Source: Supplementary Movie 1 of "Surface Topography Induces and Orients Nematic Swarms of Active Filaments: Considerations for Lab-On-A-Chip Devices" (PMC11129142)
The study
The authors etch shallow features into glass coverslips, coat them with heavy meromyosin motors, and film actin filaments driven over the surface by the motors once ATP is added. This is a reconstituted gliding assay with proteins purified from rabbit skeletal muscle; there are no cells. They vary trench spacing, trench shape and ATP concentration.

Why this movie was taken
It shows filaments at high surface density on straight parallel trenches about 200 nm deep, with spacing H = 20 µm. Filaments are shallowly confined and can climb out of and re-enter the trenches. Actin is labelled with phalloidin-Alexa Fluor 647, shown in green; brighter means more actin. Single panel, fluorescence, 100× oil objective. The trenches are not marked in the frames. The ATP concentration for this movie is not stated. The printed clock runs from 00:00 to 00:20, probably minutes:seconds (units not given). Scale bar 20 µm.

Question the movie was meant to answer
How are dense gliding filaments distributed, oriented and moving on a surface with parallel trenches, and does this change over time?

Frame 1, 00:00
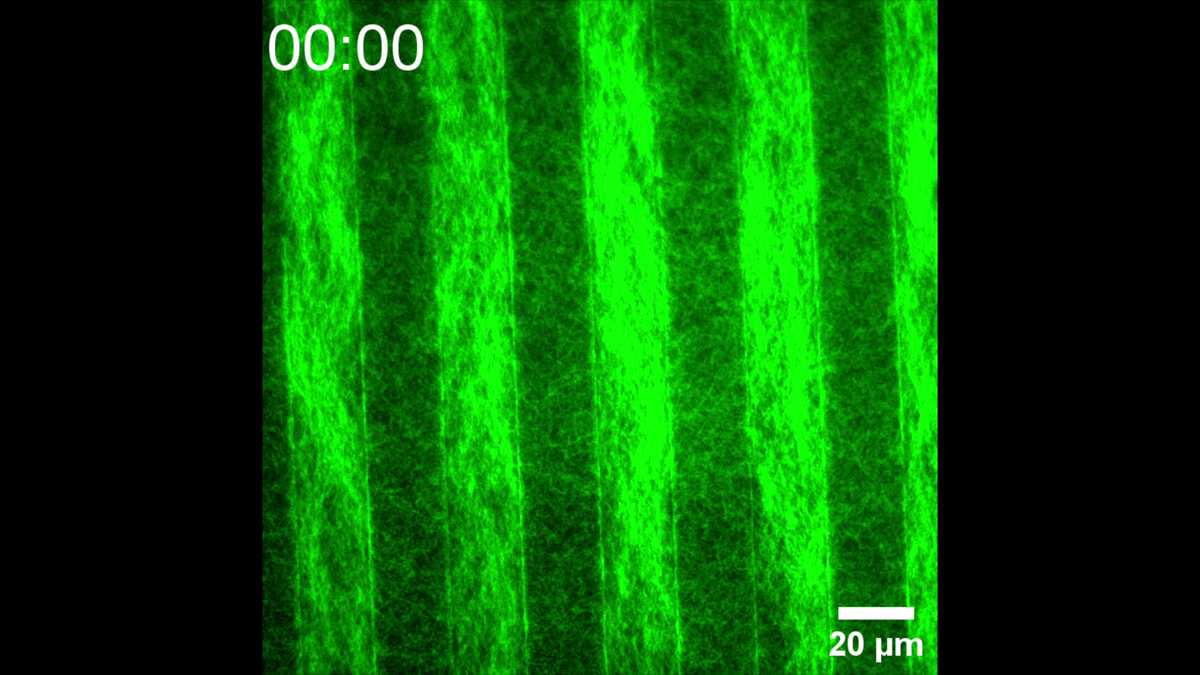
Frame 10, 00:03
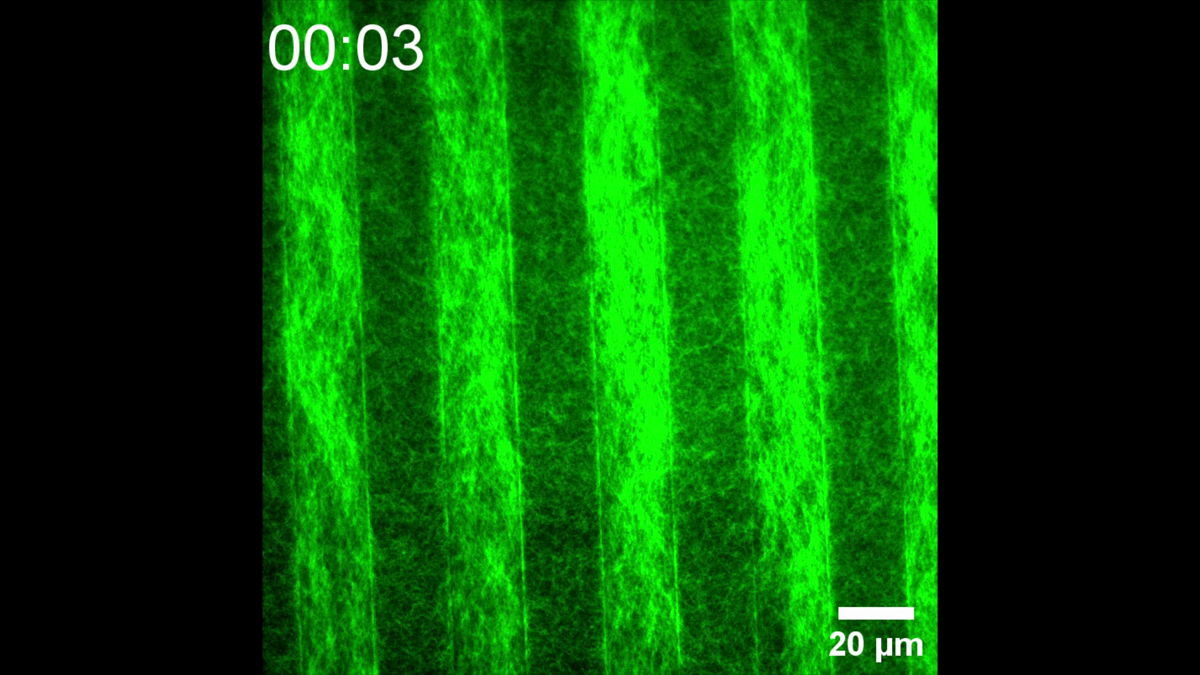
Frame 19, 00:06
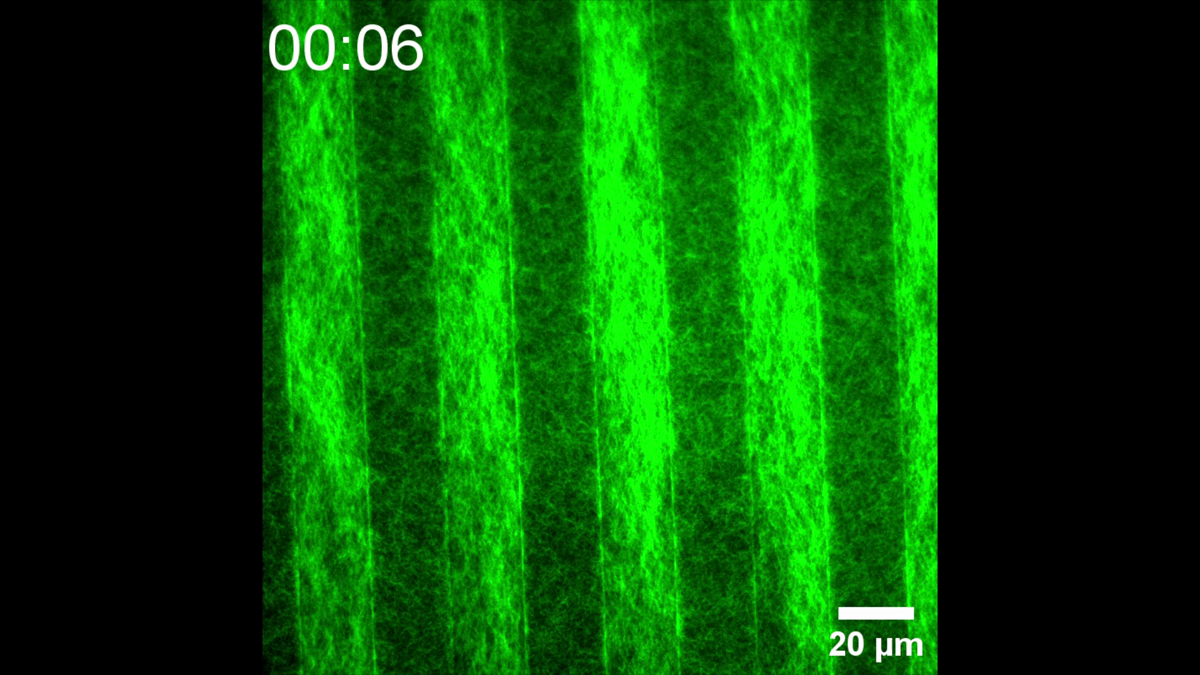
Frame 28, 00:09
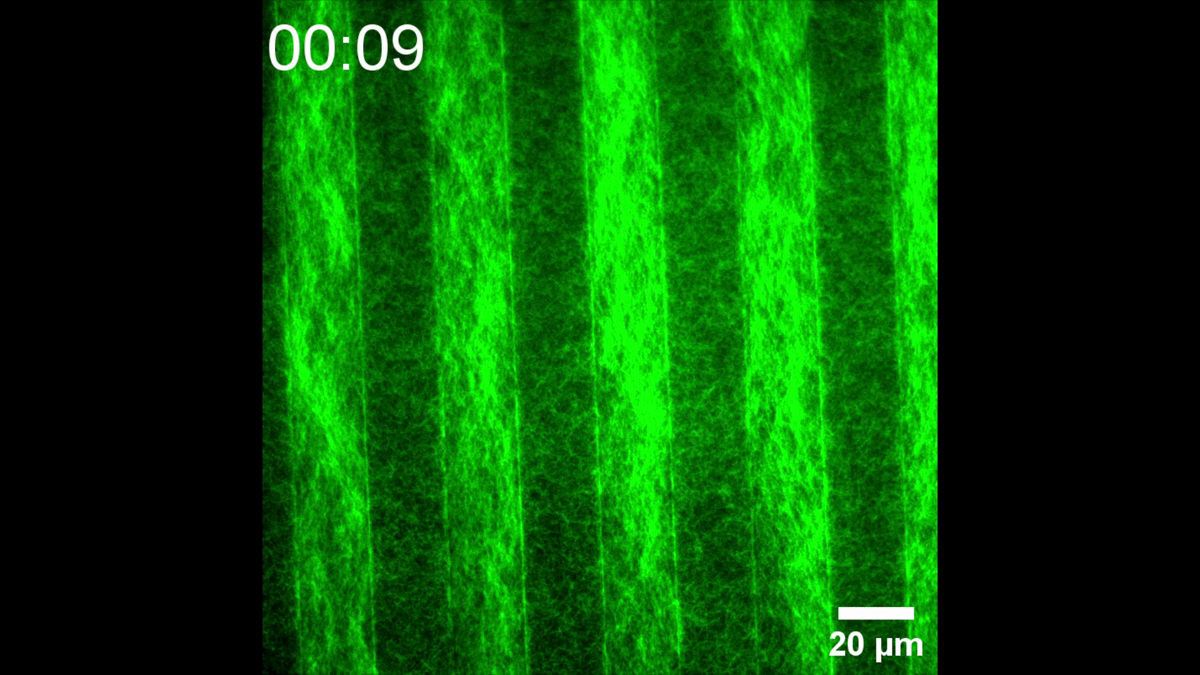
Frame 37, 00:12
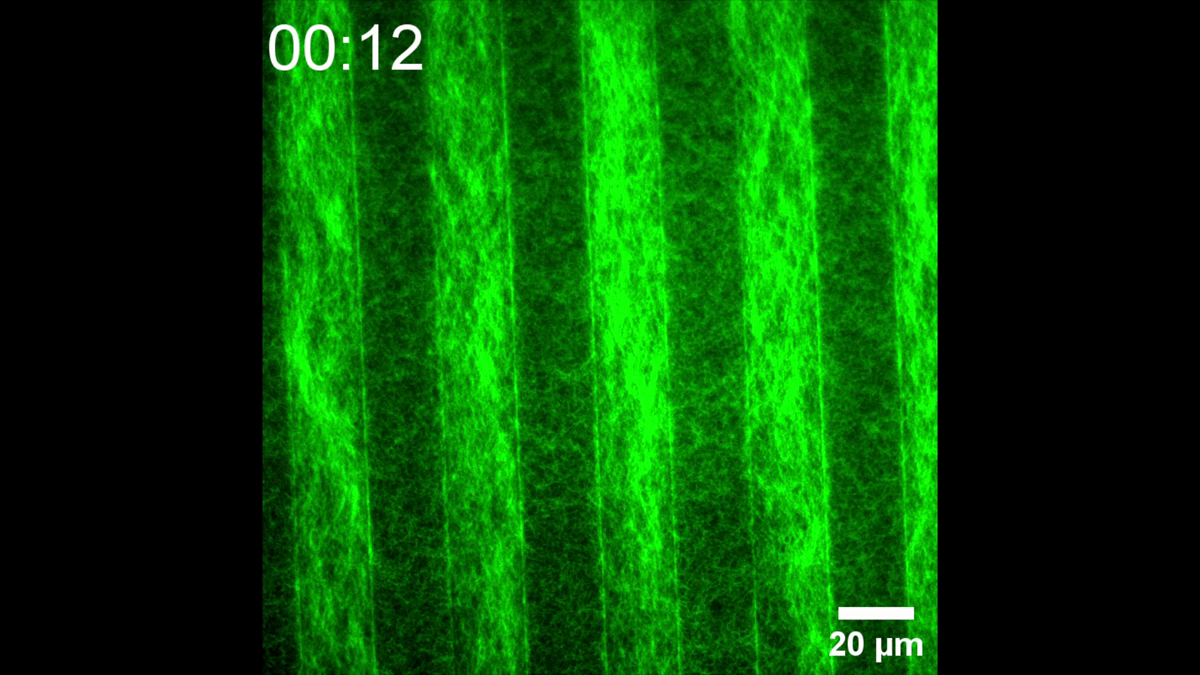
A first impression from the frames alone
Mesh strands often lie across the walls, hinting that the walls sort filaments by angle. The notes call the mesh disordered, but its clearest strands between the second and third bands often run across the strip or arc into the third band's border (most visible near frames 1, 10 and 28-37), unlike the lengthwise actin inside the bands. From established knowledge, a filament meeting an edge at a shallow angle is more easily guided along it than one meeting it steeply. My inference is that steep hits cross and shallow hits are turned, so the walls would supply the mesh with transverse filaments while retaining lengthwise ones. That would help keep the partition steady without a complete barrier. The impression rests on a few strands and no crossing was followed.

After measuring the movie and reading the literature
Plateau actin is nearly random, not clearly crosswise
In the strip the reader named, the sparse actin has no measurable preferred direction, though other plateaus and a second movie show a slight lean across the trenches whose cause was not tested.

No filament was followed across a wall, and no flat region was available as an orientation control, so the proposed sorting by angle is untested. The strip the reader pointed to does not show the effect.

On this surface motors push actin over glass with shallow trenches. Filaments crowd into lengthwise bands in the trenches, with a sparse mesh on the plateaus between. The reader thought the mesh between the second and third bands lay across the plateau, especially beside the third band.

The movie has 21 distinct images. I aligned them to the walls and measured orientation with a calibrated method; trench actin reads strongly lengthwise, S about 0.45. In the named strip, leaving out a horizontal brightness step, S is +0.002 and 12 of 21 frames are negative. The named frames run from +0.06 to -0.08, inside what random texture gives, and the margin beside the third band is not transverse. The contrast with the bands is real; the crosswise strands are most simply the tail of a near-random mesh.

The other three plateaus lean slightly across: -0.030, -0.021 and -0.023, in 18, 15 and 16 of 21 frames, and less at a coarser scale. In one other movie with 20 um trenches, two plateaus average -0.086 and -0.079 and are negative in 148 and 154 of 161 frames, with plateaus below trenches in 159; noise between frames does not explain this. Against it, trench strips there also dip to about -0.05 for a time, and the plateau lean is gone by the end, so a field-wide bias of similar size is possible. The 40 um movie is inconclusive.

The paper partly contains this. Its simulations show order below zero just outside trench edges (Fig. 8E,F), and I measured negative values there in si_007 beside walls, though not at plateau centres. Its supplement describes head-on cooperative escape in simulation, and Fig. 1D shows filaments turned by walls. Its experimental director map at 10 um spacing is mostly lengthwise on plateaus. Figs 5 and 7 give only field averages.

A possible cause is that edges and bands take lengthwise filaments and leave a faint transverse remainder. That is inference; capture, angle-dependent crossing and alignment by neighbours look alike in orientation maps. Sparse two-colour tracking of crossing against incidence angle, in both directions, with an unetched control, would decide it. What remains is small: a weak lean on some plateaus, close to what the authors' model already plots.

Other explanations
1. Movie 1 plateaus are isotropic; the strands are chance plus eye selection, with a small imaging or illumination bias. For: named strip +0.002, 12 of 21 frames negative; noise-size window values; weaker at coarser scale. Against: three other plateaus lean the same way, and si_008 leans more. About 45% for Movie 1, and by far the best account of the named strip.
2. Angle-dependent crossing as the reader proposed. For: sign; Fig. 1D shows filaments turned by walls. Against: no crossing followed, no transverse excess beside the named wall. Orientation maps cannot separate it from depletion by alignment with the bands. About 10%.
3. Long filaments bridging several edges feel no torque ('crowd-surfing', Fig. 3A). Against: actin of 3-8 um (Fig. 1A) cannot span a 20 um plateau. About 5%.

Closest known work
Nearest: PMC11129142 (source, opened). Same system; its model already plots negative plateau order and its SI states head-on escape, in simulation and not discussed as sorting. Left as new: only a small measured transverse lean on some experimental H = 20 um plateaus. PMC3413815 (passages read): review of actomyosin guiding in topographic and chemical channels; no plateau order; cites Clemmens et al. 2003 on microtubule guiding, which I did not open and treat as a lead. PMC5489493 (passages read): acute-angle collisions align actin in a motility assay; angle-selective alignment between filaments, no trenches. PMC9920894 and PMC12564213 (search text only): guiding in nanofabricated channels. Eight searches in all showed no measurement of net transverse plateau order.

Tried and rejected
Transverse strands in the named strip and beside its wall: not above noise. Illumination step: inflates the bias; removing it takes the named strip to zero and leaves the other three slightly negative. Frame-independent noise: not the source in si_008. Static background subtracted: Movie 1 centres mostly slightly negative. Filter scale: bias shrinks at 2.5 px in Movie 1. Bins touching walls are lengthwise but contaminated by the bright wall line. First H = 40 um simulation strip finding failed and was redone with hand-set walls. Crossings were not tracked; successive distinct plateau images correlate only about 0.55-0.59.

